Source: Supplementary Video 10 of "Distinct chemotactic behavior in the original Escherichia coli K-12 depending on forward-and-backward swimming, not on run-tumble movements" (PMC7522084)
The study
The authors compare the swimming, flagellar filaments and chemotaxis of the original K-12 strain ATCC10798 with those of other E. coli strains, and examine the part played by one amino acid in the filament protein FliC.

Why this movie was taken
It is a capillary (tip) chemotaxis assay in liquid. A pipette tip containing buffer with 1% agarose is inserted into a chamber of swimming cells. Top: ATCC10798, whose FliC has lysine at residue 87 (N87K). Bottom: SHU102, the same strain with its chromosomal fliC replaced by the wild-type gene. Phase contrast, no fluorescent marker; the purple-orange-white colours appear to be a false-colour intensity scale, not explained. The legend says the first 10 s are without serine and the last 10 s with 1 mM serine. The printed clock (unit not shown, probably s) reads 0.0 in the first frame and 9.9 in the last of 200 frames, so it probably restarts for the second part; this is unsure. The tip is not labelled in the frames. Scale bar 200 µm.

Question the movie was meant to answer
How are cells of each strain distributed in the chamber without and with serine, and does the fliC difference matter?

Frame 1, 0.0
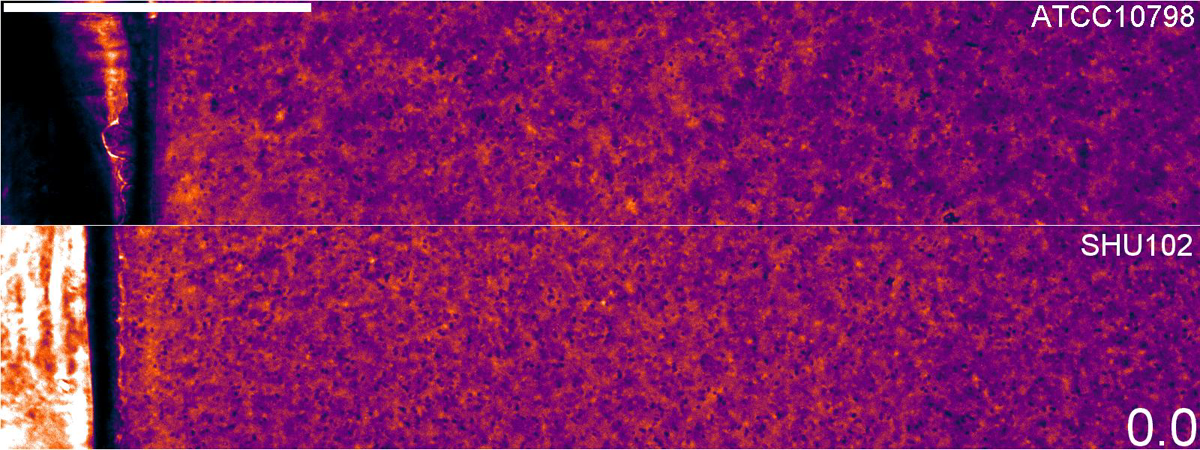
Each chamber holds a dense suspension of E. coli, which swim by rotating helical filaments built from thousands of FliC subunits. In wild-type E. coli, counterclockwise motor rotation bundles the filaments and drives a run, while a switch to clockwise disrupts the bundle and makes the cell tumble. Serine binding to the receptor Tsr inhibits the kinase CheA, lowering CheY-P and so tumbling; methylation adapts the receptor, though incompletely for serine (PMC4892596), letting a cell compare concentrations over time and lengthen runs up a gradient. ATCC10798 is not simply a poor swimmer: the same study's Supplementary Video 1, in free liquid, shows its cells swimming with a rolling body, and its legend reports 180° reversals in place of run-and-tumble. The test is therefore whether cells with N87K filaments, which turn back rather than reorient, still gather at serine as wild-type FliC cells (SHU102) should.

By the legend, no serine is present yet. Both populations are spread through the liquid as fine dark specks, probably single cells or small groups, with no dense band against the structure at one end, presumably the tip. The slight brightening beside it is not safe evidence of accumulation, since phase halos form at such edges. This is the unstimulated baseline; one still cannot show which cells are swimming.

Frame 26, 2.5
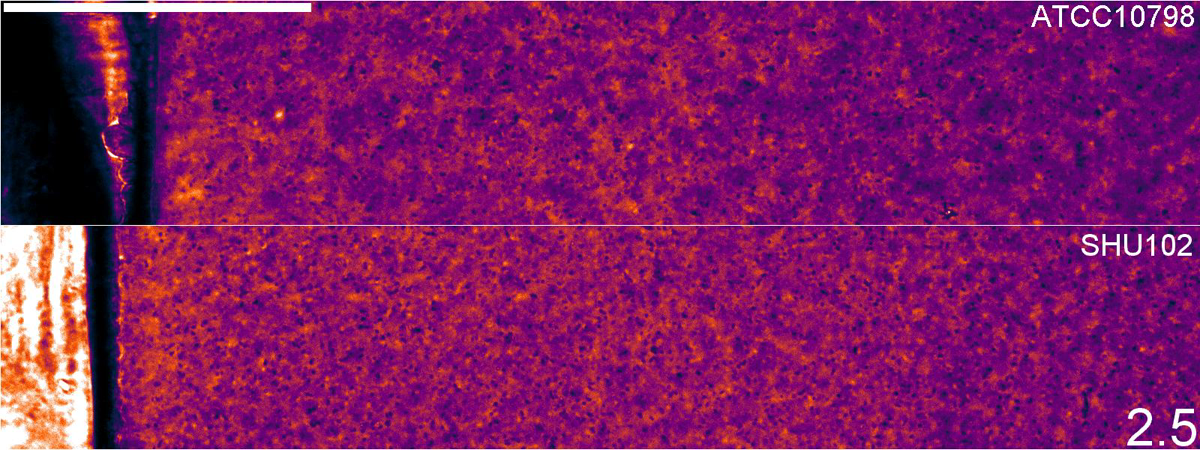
SHU102 cells are swimming vigorously but without a shared heading, as expected of runs and tumbles with no attractant. Their dark specks rearrange almost completely within about 0.4 s (taking the clock as seconds), and over a second many leave straight tracks of 10 µm or more pointing in all directions. The pattern changes at the rate expected of cells travelling straight at about 13–16 µm/s, whereas Brownian motion alone would shift a non-swimming E. coli by only about a micrometre in 0.4 s. Flagellar propulsion is therefore the clear cause.

ATCC10798 behaves differently: a typical in-focus speck shifts only about 1–2 µm in half a second, and the fine pattern spreads like slow diffusion, at roughly 1–2 µm²/s, with few or no straight tracks. That is somewhat faster than expected for passive cells, so short back-and-forth swimming, body rolling or gentle stirring may contribute. The coarser bright mottling probably includes cells above or below focus, since this strain's out-of-focus cells look bright in the study's free-swimming movie; the patch beside the presumed tip could also be fixed background.

Neither strain builds a lasting band at the tip: random swimming keeps the SHU102 cells mixed, so this baseline tests motility, not yet chemotaxis.

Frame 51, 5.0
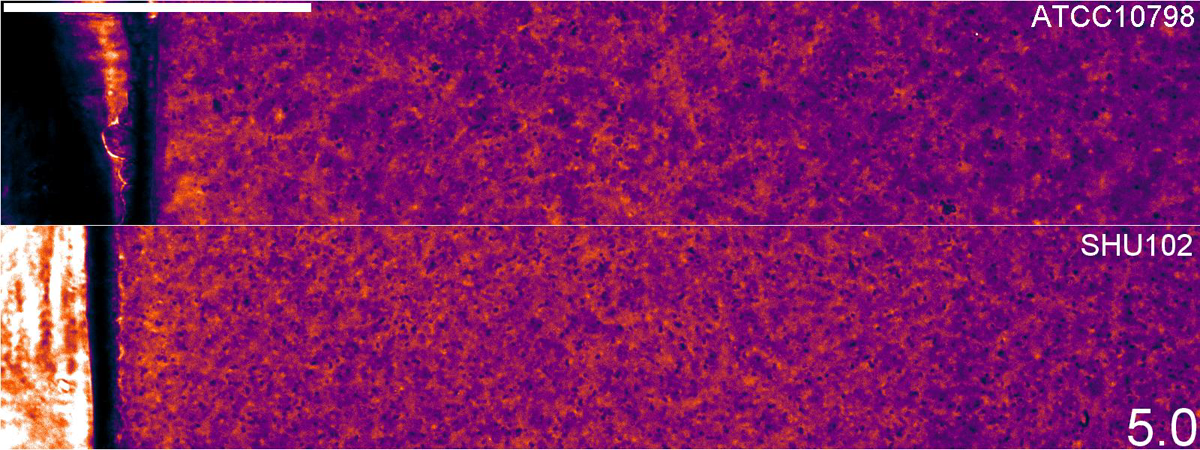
SHU102 cells keep mixing at random with no net gain near the presumed tip, as expected if no serine gradient is biasing their runs. Their dark specks are largely rearranged from one moment to the next, yet overall density looks unchanged. Runs of about 15 µm/s, broken in typical E. coli by a tumble roughly every second, would carry a cell only a few tens of micrometres in 2.5 s, and equally in all directions. Unstimulated CheA probably holds CheY-P, and thus tumbling, near its adapted level.

ATCC10798 turns over far more slowly: its fine pattern still correlates at about 0.45 after a second, against about 0.03 for SHU102, and most specks creep by a micrometre or two where SHU102 cells would have swum away. A clump roughly 10 µm across, far from the tip, has edged several micrometres since the recording began and changes its outline, so it is suspended and is not stuck to the glass. Slow movement in this chamber does not show that N87K filaments cannot propel, because the same strain swims in the study's free-liquid movie; close packing, culture state or frequent reversal could each keep net movement small. ATCC10798 does not accumulate at the tip either, so sensing remains untested.

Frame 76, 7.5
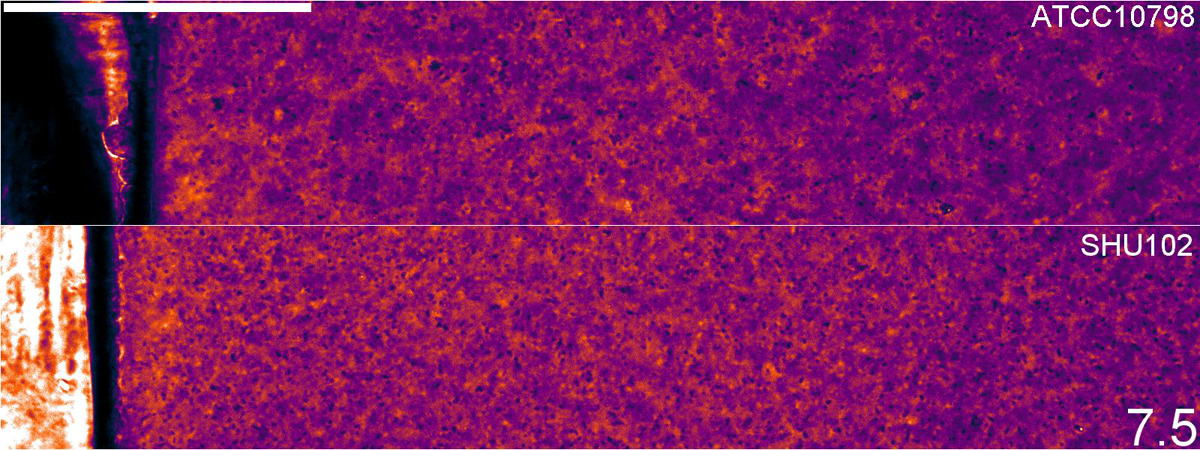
Both populations remain in the unstimulated state, and neither gains cells at the presumed tip. SHU102 cells keep rearranging: hardly any dark speck can be matched from one moment to the next, and different gaps and small crowds form and dissolve with no shared heading. That is what random, self-propelled mixing predicts.

ATCC10798 now gives a clearer sign of cells that are not swimming. A dark clump well away from the tip, roughly 10 µm across and so probably several cells, holds its place throughout, and at least one smaller speck nearer the tip does too. Sustained runs would have carried swimmers tens of micrometres, but a free, non-swimming cell would drift only 1–2 µm, so stuck and merely unpropelled cells look alike here. Other ATCC10798 specks do change, so the strain is probably a mix. SHU102 also has one dark object that stays put for most of the interval, so a few immobile bodies alone do not implicate N87K.

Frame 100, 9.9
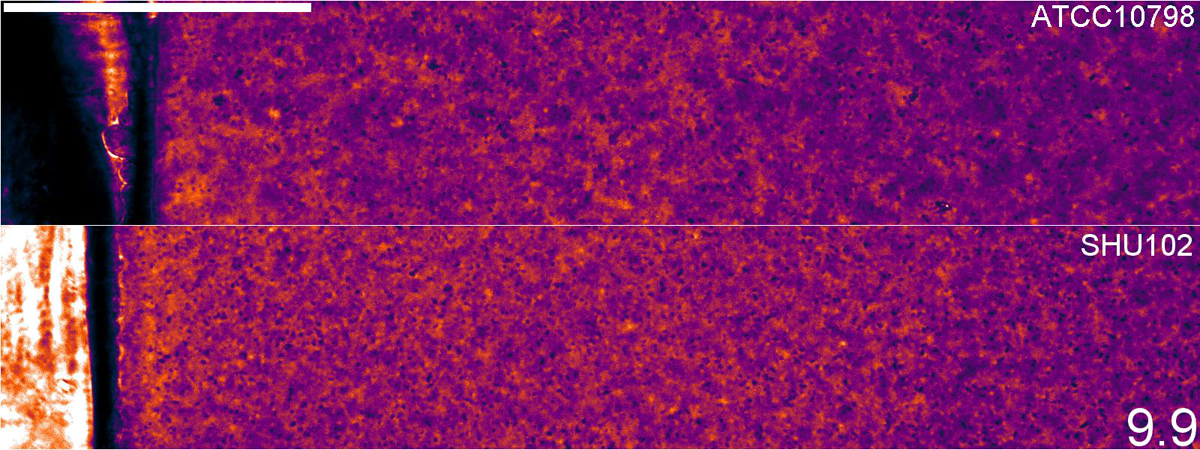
The baseline ends, by the legend, with neither population redistributed: both strains remain spread through the chamber, and neither builds a band at the presumed tip. Agarose and buffer alone therefore show no visible attraction or repulsion over these 10 s.

SHU102 cells still exchange places almost completely between moments 0.4 s apart, with no shared heading. That steady turnover shows propulsion is sustained; it does not report how often the motors switch, because tumbles are not resolved in so dense a field.

ATCC10798 still changes slowly. The roughly 10 µm clump persists, but over the whole recording it has moved about 8 µm and its bright core has come and gone, so it is a suspended, turning group of cells and is not fixed to the surface. A passive body that size should diffuse only about 1–2 µm in 10 s. The strain's general drift of about 0.5 µm/s toward the tip explains only part of the movement, so flagella on its cells may be pushing and turning it.

Chemotactic drift in E. coli is typically only a few micrometres per second, so a dense serine band would probably take longer than 10 s to form. If one is already present when the serine part begins, it likely formed before that recording.

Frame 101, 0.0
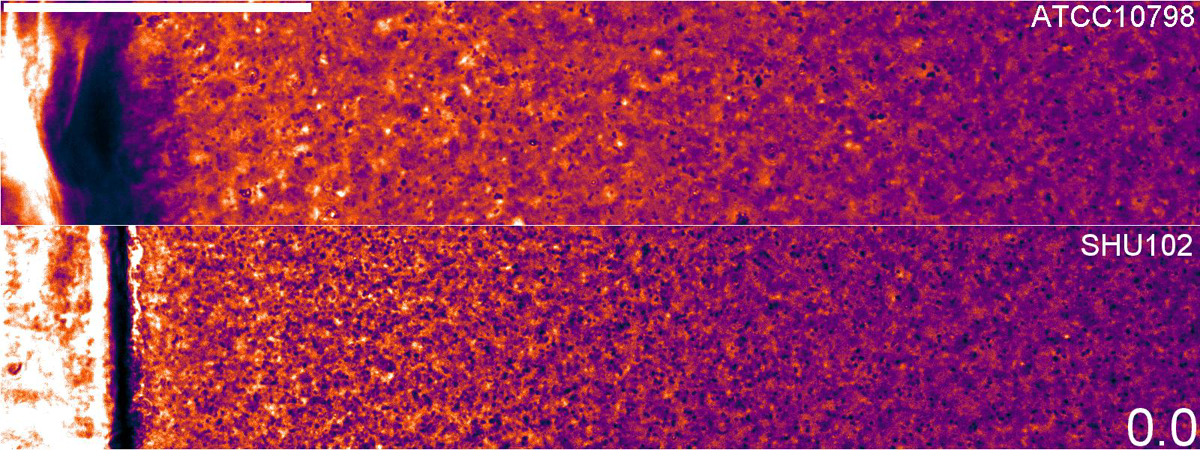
SHU102 cells now appear crowded toward the tip, as expected if serine sensed by Tsr has lengthened their runs up the gradient. Their speckling is densest and most contrasted over roughly the first 300 µm beyond the tip, where in-focus specks are about 1.7 times as common as in the baseline, then thins with distance. The clock has restarted and both tips look different, so this is a new recording, by the legend with 1 mM serine. The cells did not gather between these two frames: at a drift of a few micrometres per second, a zone this wide probably took a minute or more.

ATCC10798 shows a weaker version of the same change. Its field brightens toward the tip over a similar distance and almost as steeply as that of SHU102, in-focus dark specks there are about a third more common than in the baseline while those far away are little changed, and large bright bodies, probably cells and clumps out of focus, are commonest nearest the tip. N87K cells have therefore probably gathered too, which would mean that they sense serine and can climb. Uneven lighting, different starting densities or times after tip insertion could contribute, so the size of the difference between strains is less secure than its direction.

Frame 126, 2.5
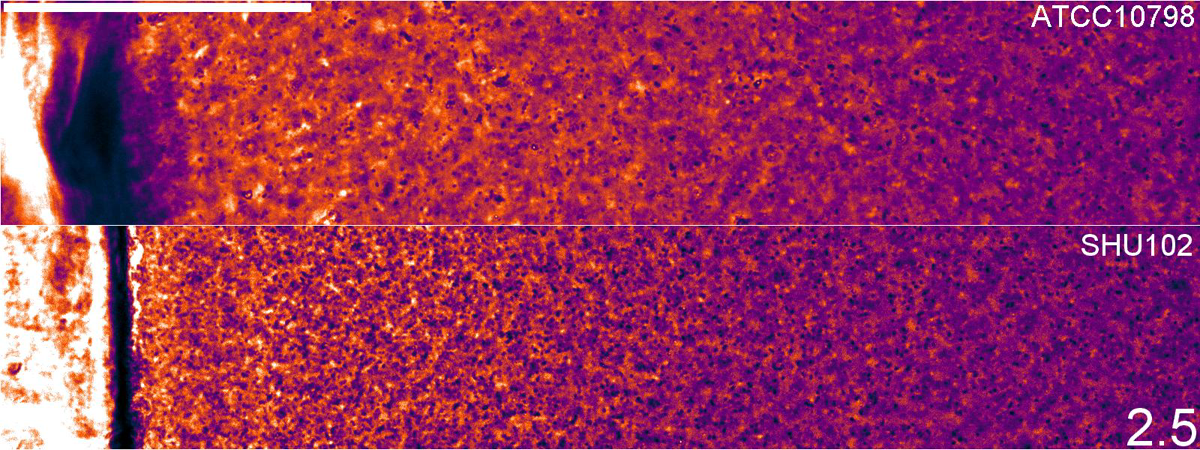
SHU102 cells keep swimming inside the crowd near the tip, so they are not held there by sticking. Their specks rearrange almost completely between moments 0.4 s apart, at about the same swimming speed as in the baseline, yet the dense zone keeps its extent and still thins with distance. Cells probably enter and leave continually: Tsr signalling lowers CheY-P and prolongs up-gradient runs, while tumbling and adaptation by methylation let cells turn and spread back. No inward stream is visible; beneath the random swimming, the whole SHU102 field slides away from the tip at about 2 µm/s, equally at all distances, which is probably slow liquid flow. Flow away from the tip cannot have gathered the cells toward it.

ATCC10798 also keeps its weaker gradient of cells and brightness toward the tip. Its cells still creep, shifting about 1–2 µm in half a second with few straight tracks, and two ring-like bodies and several bright patches near the tip barely move. Slow cells could still have gathered if the swimmers among them climbed for minutes before filming, or if they swam faster earlier. The movie does not show which, and lighting may account for part of the gradient.

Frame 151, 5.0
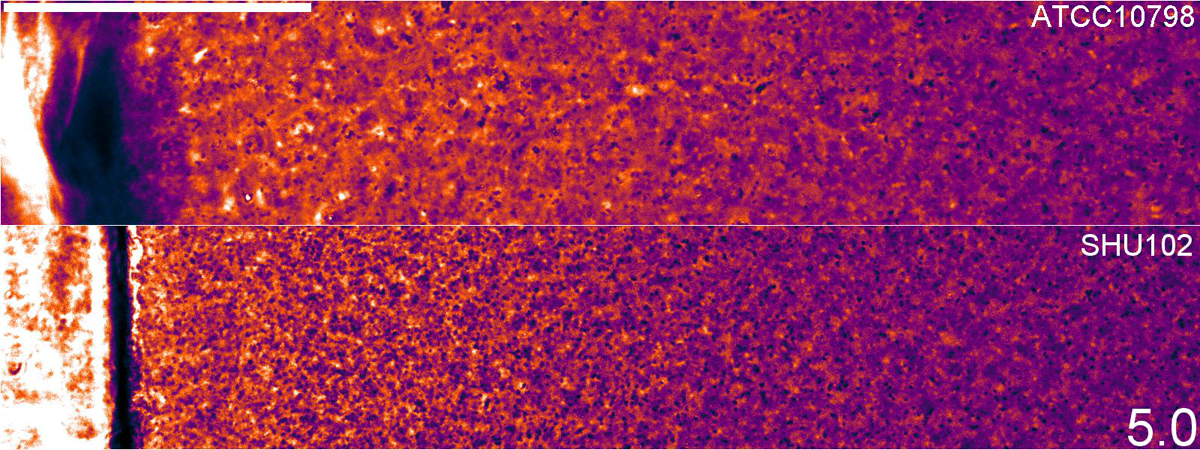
SHU102 cells stay crowded near the tip while swimming vigorously, so serine appears to shift where they are on average without pinning individuals there. Their specks rearrange almost completely every 0.4 s, yet the dense zone neither widens nor sharpens. Persistence over seconds does not by itself show that biased runs maintain the crowd: with an effective diffusion of one to a few hundred µm²/s, typical of swimming E. coli, a 300 µm zone would take minutes to disperse even without bias. The better evidence for Tsr-guided climbing is that this crowd was absent from the serine-free recording.

ATCC10798 keeps its weaker enrichment toward the tip, with no visible gain or loss in this interval. Near the tip, a ring-like body a few micrometres across drifts only a micrometre or so, and its centre turns bright from about 2.8 and stays so. In the study's free-swimming movie, ATCC10798 cells seen end-on look like dark rings with a bright centre, so this is probably a cell or small cluster standing on end or changing depth. Finer specks around it creep and change places slowly.

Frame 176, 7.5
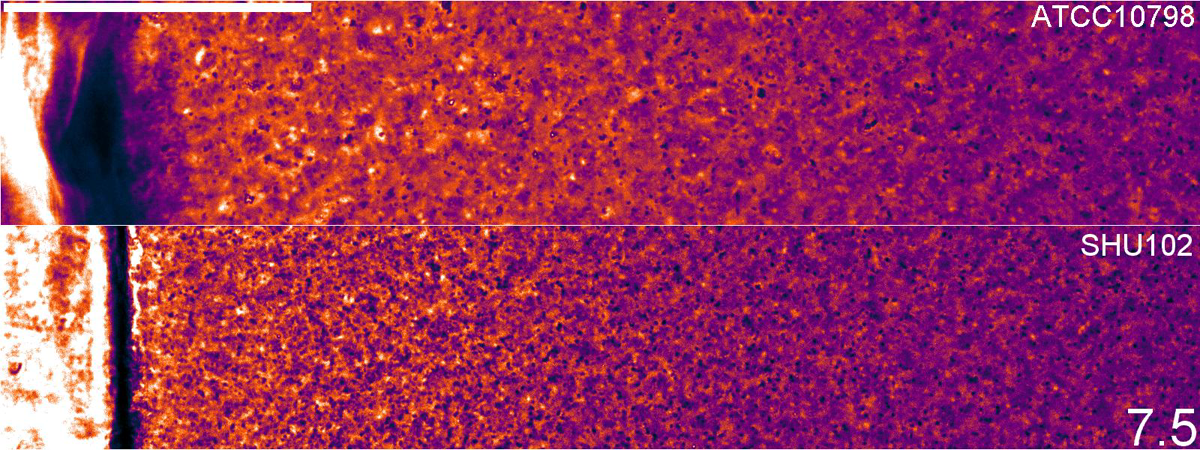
SHU102 cells stay crowded near the serine source and keep exchanging places, with no visible gain or loss. Their specks are almost wholly rearranged every 0.4 s, while the zone still thins with distance. Continued swimming without net redistribution is what a slowly changing crowd would show over so short a time, so this adds little new evidence for Tsr-guided drift.

ATCC10798 also keeps its shallower gradient, and its pattern is slow but not fixed. The ring-like body creeps along the tip edge at about 0.4 µm/s, close to the drift of the cells around it, while its centre turns from bright to dark after about 6.7; some bright patches fade over 1–2 s while others persist. It is therefore probably suspended and not attached. Phase contrast can reverse as an object changes depth, so it and some of the patches are probably clumps or cells slowly shifting in height or orientation, though focus drift could contribute. Slow movement of the cells in view does not mean the population ignored serine, because the enrichment toward the tip remains.

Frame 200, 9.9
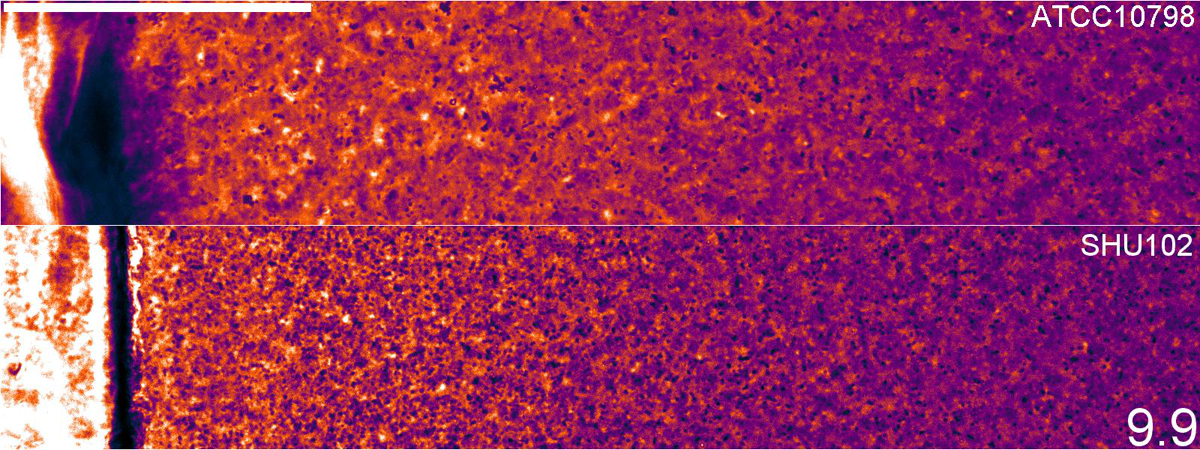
The serine recording ends with SHU102 strongly crowded toward the tip and ATCC10798 more weakly so. SHU102 cells again swap places almost completely every 0.4 s while the dense zone keeps its extent. Serine, at about 900 µm²/s, needs roughly a minute to diffuse 300 µm, so the gradient the cells sense through Tsr probably barely changes in 10 s.

ATCC10798 keeps its slow behaviour. Several bright bodies nearly hold position, and the ring-like body near the tip becomes a solid dark patch from about 8.7 onward, probably as it turns or comes into focus, while finer specks creep.

Because the strains are described as differing only in fliC, and FliC builds the filament rather than the sensory pathway, the simplest reading is that N87K filaments leave serine sensing intact. ATCC10798 can still gather in liquid, though less strongly here, perhaps because its cells reverse instead of reorienting or because they move more slowly in this chamber. That remains an inference: the gathering itself was not filmed, and the two chambers' tips, lighting, depth of focus and starting densities may differ.

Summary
*E. coli* swims by rotating filaments of FliC. In other work, serine binding to Tsr inhibits CheA, lowers CheY-P and suppresses tumbling; methylation adapts the response, incompletely for serine (PMC4892596), so runs up a gradient last longer. ATCC10798, with N87K FliC, is described in the study's own Supplementary Video 1 as reversing by 180° instead of running and tumbling.

In the first recording (0.0–9.9, probably seconds; no serine by the legend), both strains stay spread through the chamber. SHU102 cells swim at about 13–16 µm/s without a shared heading, so their pattern is replaced within about 0.4 s. ATCC10798 cells mostly creep, like slow diffusion at roughly 1–2 µm²/s. A clump of about 10 µm moves some 8 µm and turns, so it is suspended and not stuck.

When the clock restarts, by the legend with 1 mM serine, SHU102 is already crowded over roughly 300 µm beyond the presumed tip, with about 1.7 times the baseline density of in-focus specks. ATCC10798 shows a weaker gradient: about a third more specks near the tip, little change far away, and brightening almost as steep. Both patterns hold steady to 9.9. The movie thus compares states before and after accumulation, without showing accumulation itself.

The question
The movie answers partly. Without serine, both strains are broadly dispersed with no band at the presumed tip (first 0.0 and 5.0 frames). With serine, SHU102 is clearly denser toward the tip, and ATCC10798 is probably enriched too, but less so (second 0.0, 5.0 and 9.9 frames). Changing the filament protein therefore does not appear to abolish the response to serine in liquid, although it may weaken it; the motility difference between the strains is much plainer than the difference in whether they gather. The movie cannot give the strength of the effect: crowd formation and filaments are not shown, only one chamber per condition is visible, and starting density, elapsed time, tip shape, focus or lighting could differ. Brightness alone is weak evidence, but the rise in specks near the tip relative to far away supports it in both strains.

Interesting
First, SHU102 forms a broad graded zone, with no thin layer at the tip, while its whole field slides away from the tip at about 2 µm/s, probably by liquid flow. Random swimming may balance upward drift, Tsr may saturate near the source, or the flow may smear the crowd. I am fairly sure of the shape and drift, unsure of the cause. Filming from tip insertion at several serine concentrations, with tracked fluorescent cells and passive beads, would separate these.

Second, ATCC10798 appears enriched although most of its cells in view hardly travel, while in the study's free-liquid movie tracked cells swim at about 12–20 µm/s. A swimming minority may have gathered over minutes, cells may have slowed in this chamber, or frequent reversals may hide net movement. My confidence in the slow movement is high and in the explanation low. Tracking single ATCC10798 cells in the same chamber at lower density would test it.

Third, large bright bodies become commoner near the tip with serine in both strains, and a ring-like one in ATCC10798 changes from bright-centred to dark. These are probably cells and clumps out of focus or on end, so part of the response lies outside the focal plane. My confidence is moderate. Focal stacks of matched chambers, with a non-metabolizable attractant and a tsr mutant in each fliC background, would show how much of the gathering depends on serine sensing.

